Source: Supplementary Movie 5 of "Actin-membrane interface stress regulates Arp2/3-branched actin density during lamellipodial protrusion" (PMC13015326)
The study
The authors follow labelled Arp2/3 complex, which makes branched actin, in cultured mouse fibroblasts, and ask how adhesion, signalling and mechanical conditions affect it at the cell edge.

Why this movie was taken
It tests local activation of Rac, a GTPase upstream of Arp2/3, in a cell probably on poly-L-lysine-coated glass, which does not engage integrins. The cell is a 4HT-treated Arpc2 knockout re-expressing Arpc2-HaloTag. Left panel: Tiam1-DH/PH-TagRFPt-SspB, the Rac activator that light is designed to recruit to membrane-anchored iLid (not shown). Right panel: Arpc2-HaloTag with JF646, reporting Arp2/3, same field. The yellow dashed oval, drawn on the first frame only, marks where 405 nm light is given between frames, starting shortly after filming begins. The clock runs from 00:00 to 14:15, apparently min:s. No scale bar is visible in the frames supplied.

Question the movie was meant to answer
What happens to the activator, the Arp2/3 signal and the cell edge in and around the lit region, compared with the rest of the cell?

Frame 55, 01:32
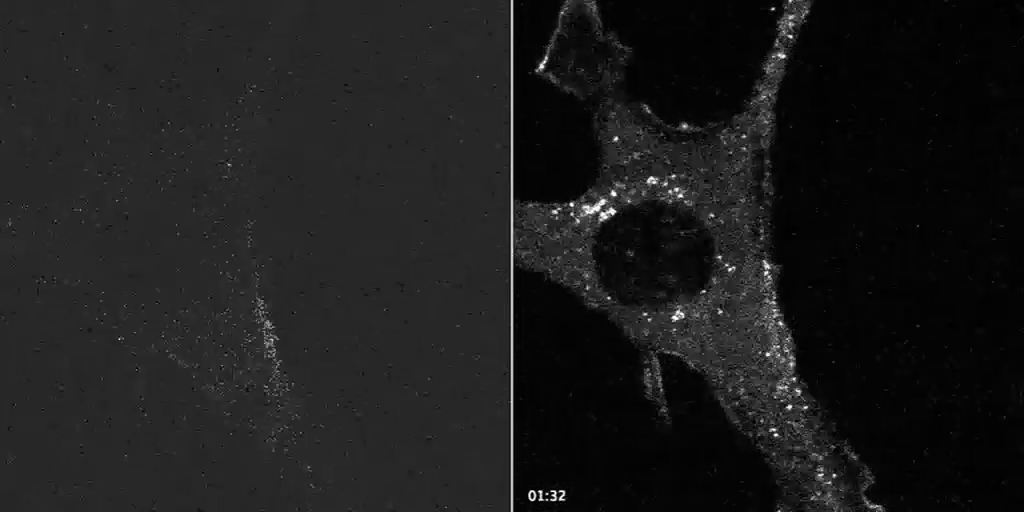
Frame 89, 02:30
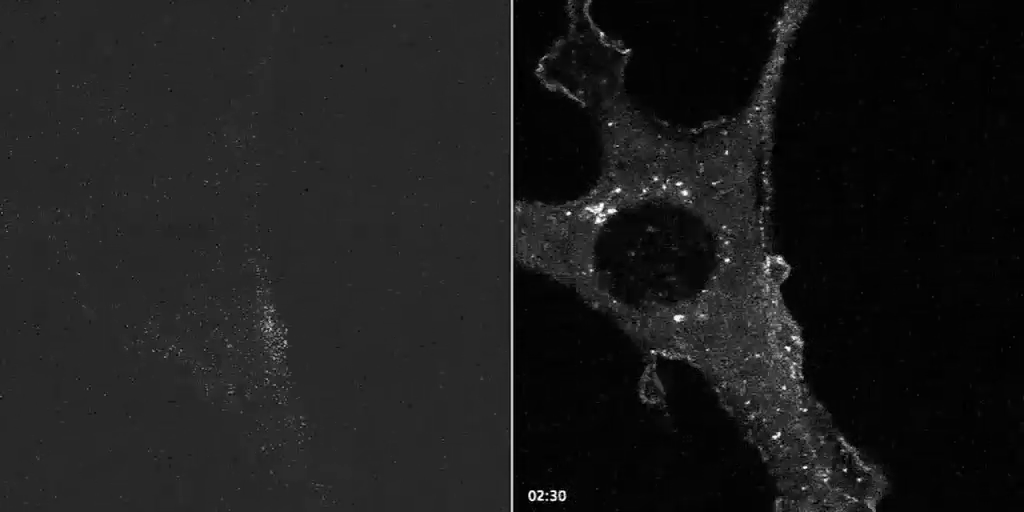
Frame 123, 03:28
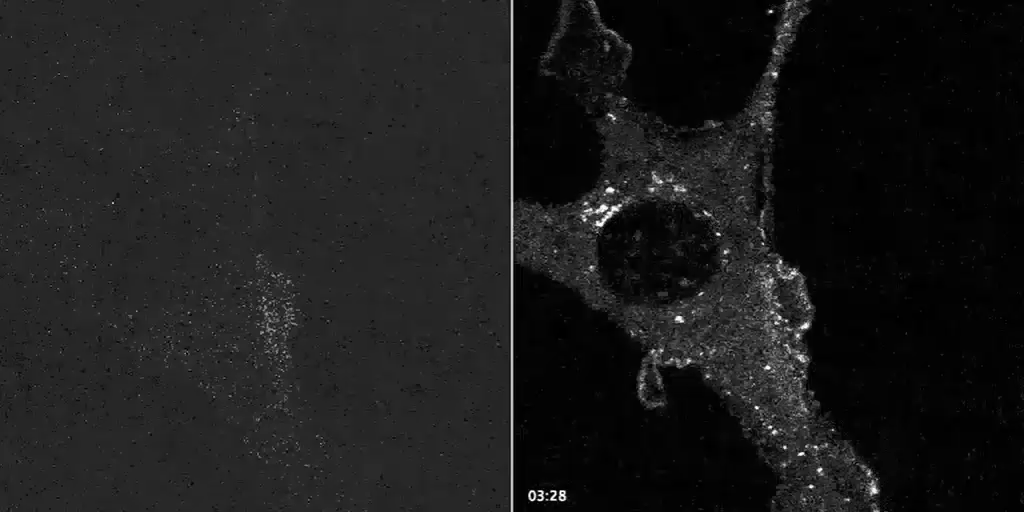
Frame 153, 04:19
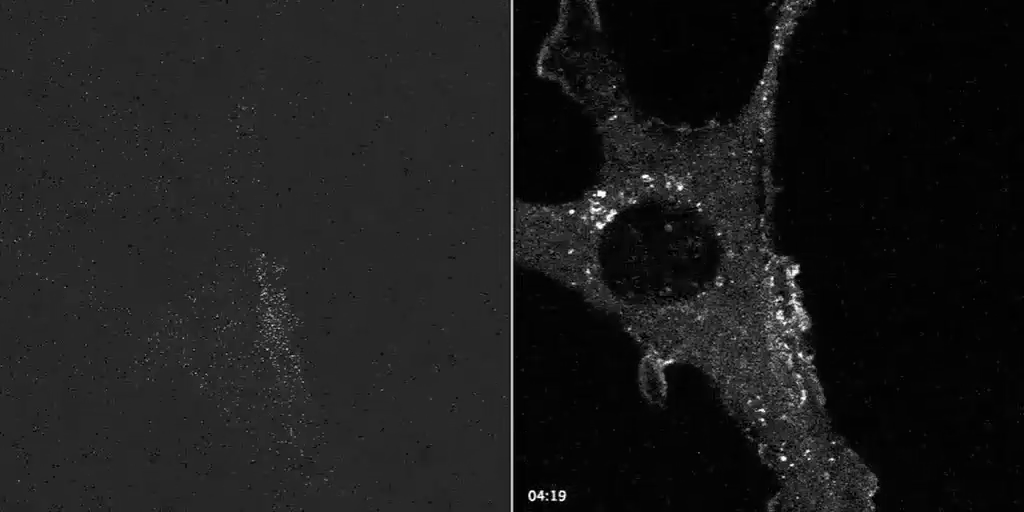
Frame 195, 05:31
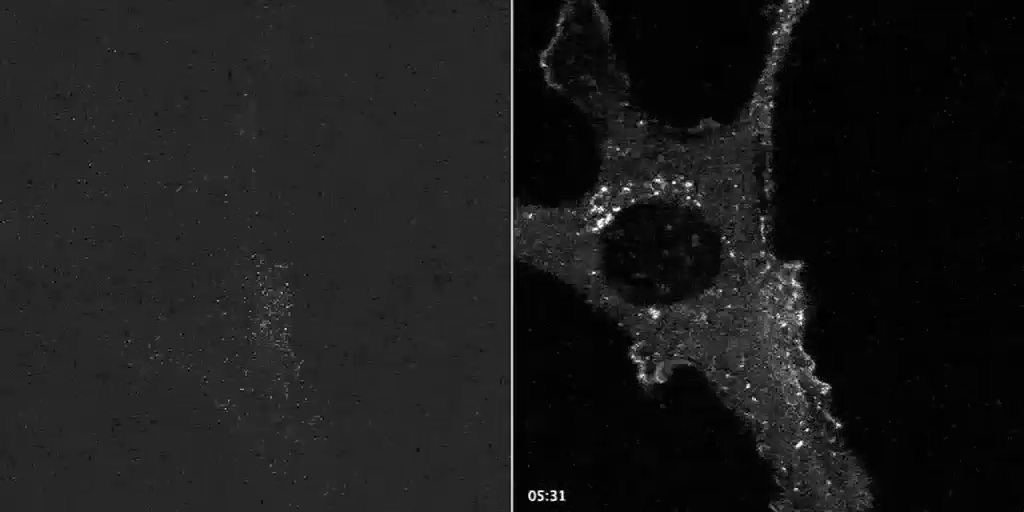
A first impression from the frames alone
The lobe looks hollow in both channels, suggesting a folded or cup-like ruffle rather than a flat sheet. Frames: Arpc2 forms a closed outline with an outer rim, an inner line near the former margin and a dim centre. Around frames 129-143 the faint Tiam1 signal also seems stronger along the outline than in the middle. Knowledge: activator on a flat sheet's membrane should fill the sheet fairly evenly, whereas upright membrane raises signal at its walls. Inference: the inner line may be a second upright wall, as in a circular ruffle or macropinocytic cup. The related outline at frames 489-501 would be a repeat.

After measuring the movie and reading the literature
Hollow-looking lobe is probably an ordinary flat sheet
In one lit lobe of one cell Arp2/3 forms a ring while the light-recruited activator fills the middle with only a modest dip, and the ring's inner side is the old cell margin, which fits an ordinary thin sheet better than a folded cup, although height was never imaged.

No z-stack, membrane marker or fluid-uptake test exists for this movie, so neither flatness nor a cup can be shown. What follows is one lobe in one cell.

The first reader saw a lobe hollow in both channels. For Arp2/3 that holds: the middle is below the rim in 18 of 18 unique frames, at 0.42 of its value. For the activator the reader was right only about a mild dip. Tiam1 in the middle is below the rim in 14 of 18 frames, 7 of 8 in the frames named, and below the inner line in 18 of 18, but at 0.79 of the rim. Another definition of the bands, biased the other way, gives 1.25. The middle keeps 2.5 times the level of the flank before light: it is filled, unevenly.

The inner line is the best clue. The Tiam1 peak sits at the same place, within about 4 pixels, in 33 of 34 windows from frame 91, while the outer edge travels 22 pixels outward. A second wall raised with the lobe should not have been there beforehand. A thick margin with a thin sheet growing from it would be; the thickness is inferred.

Comparisons are mixed. A second lit lobe has the Arpc2 ring in 11 of 11 frames and Tiam1 below rim in only 5 of 11. Movie 16's advancing lobe also has a mild Tiam1 rim excess, 52 of 57 frames, so that feature is not specific to walls, but it is a colour merge under different conditions. An unlit process looked rimmed but measured otherwise, 12 of 23, and is withdrawn as support. The late outline lacks the inner Tiam1 line, 0 of 8.

The cell is the fibronectin cell of Figure 2E, not PLL. The paper describes flat protrusions on fibronectin and folds on PLL; its kymograph passes below this lobe.

During the retreat the Arpc2 rim brightens by 7-35%, but the Tiam1 rim/centre ratio gives no decision, 1.26 against 1.28. A brief lift and in-plane compaction both remain. Withdrawal and regrowth of lamellipodia, and lift-off under photoactivated Rac, are known.

I put an ordinary sheet at about 80% and a cup at about 10%. Nothing beyond a description of this lobe is new.

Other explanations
1. Cup or circular ruffle with two upright walls, about 10%. For: closed Arpc2 outline 18 of 18; Tiam1 below rim 14 of 18 and below inner line 18 of 18. Against: the inner line predates the lobe; no inward-moving ring seen by eye in frames 135-204 (no quantitative search).
2. Flat sheet whose rim lifts or folds back in the retreat, about 25% as an addition to the best explanation. For: Arpc2 rim rises 83.8 to 97.7, ratio interval 1.07-1.35, as the edge retreats. Against: Tiam1 rim/centre 1.26 before and 1.28 during, difference [-0.31 to 0.69], too wide to decide; Tiam1 rim itself did not clearly rise (15.2 to 13.0, ratio 0.69-0.99). In-plane compaction fits equally.
3. Noise or compression explains the apparent deep holes of single Tiam1 frames, likely for those; not for the modest dip, present in 14 of 18 frames.
4. Uneven recruitment: lobe rows 268-312 lie mostly above the lit oval, y 300-381. Untested.
5. Bleb, under 5%: Arpc2 lines the advancing edge.

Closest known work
Nearest: PMC2535565 (passages opened): spreading fibroblasts show a festooned lamellipodium/lamellum boundary behind the edge, and a lamellipodium that may ruffle, withdraw and regrow. Same geometry and cycle; differs in having no optogenetics, Arpc2 or Tiam1, and its boundary advances while this line stays.
PMC13015326 (source, opened): Arpc2 edge band, Tiam1-filled lobe in Fig. 8; does not discuss this lobe.
PMC8042924 (passages opened): photoactivated Rac1 gives sheet-like ruffles and lift-off of lamellipodia, macropinosomes after deactivation; 3D and dorsal.
PMC8355319 (passages opened): macropinosomes from colliding ruffles in macrophages.
PMC8203412 (abstract opening only): light-induced premacropinosomes in macrophages.
Left as new: only the description that the inner Tiam1 line of one lit lobe is the pre-existing margin; no new biology.

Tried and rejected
Unlit process as an internal control: looks rimmed but measured 12 of 23, median 0.94; dropped. Strong Tiam1 hollow: rejected; modest dip kept (14 of 18). My earlier wording 'not confirmed' for Tiam1 was too strong and is narrowed. Two Tiam1 rim definitions disagree in sign (0.79 against 1.25). Tiam1 fold test in the retreat: inconclusive. Late outline as a repeat: no inner Tiam1 line, 0 of 8. PLL substrate: rejected by Fig. 2E. Ring internalisation: by eye only.

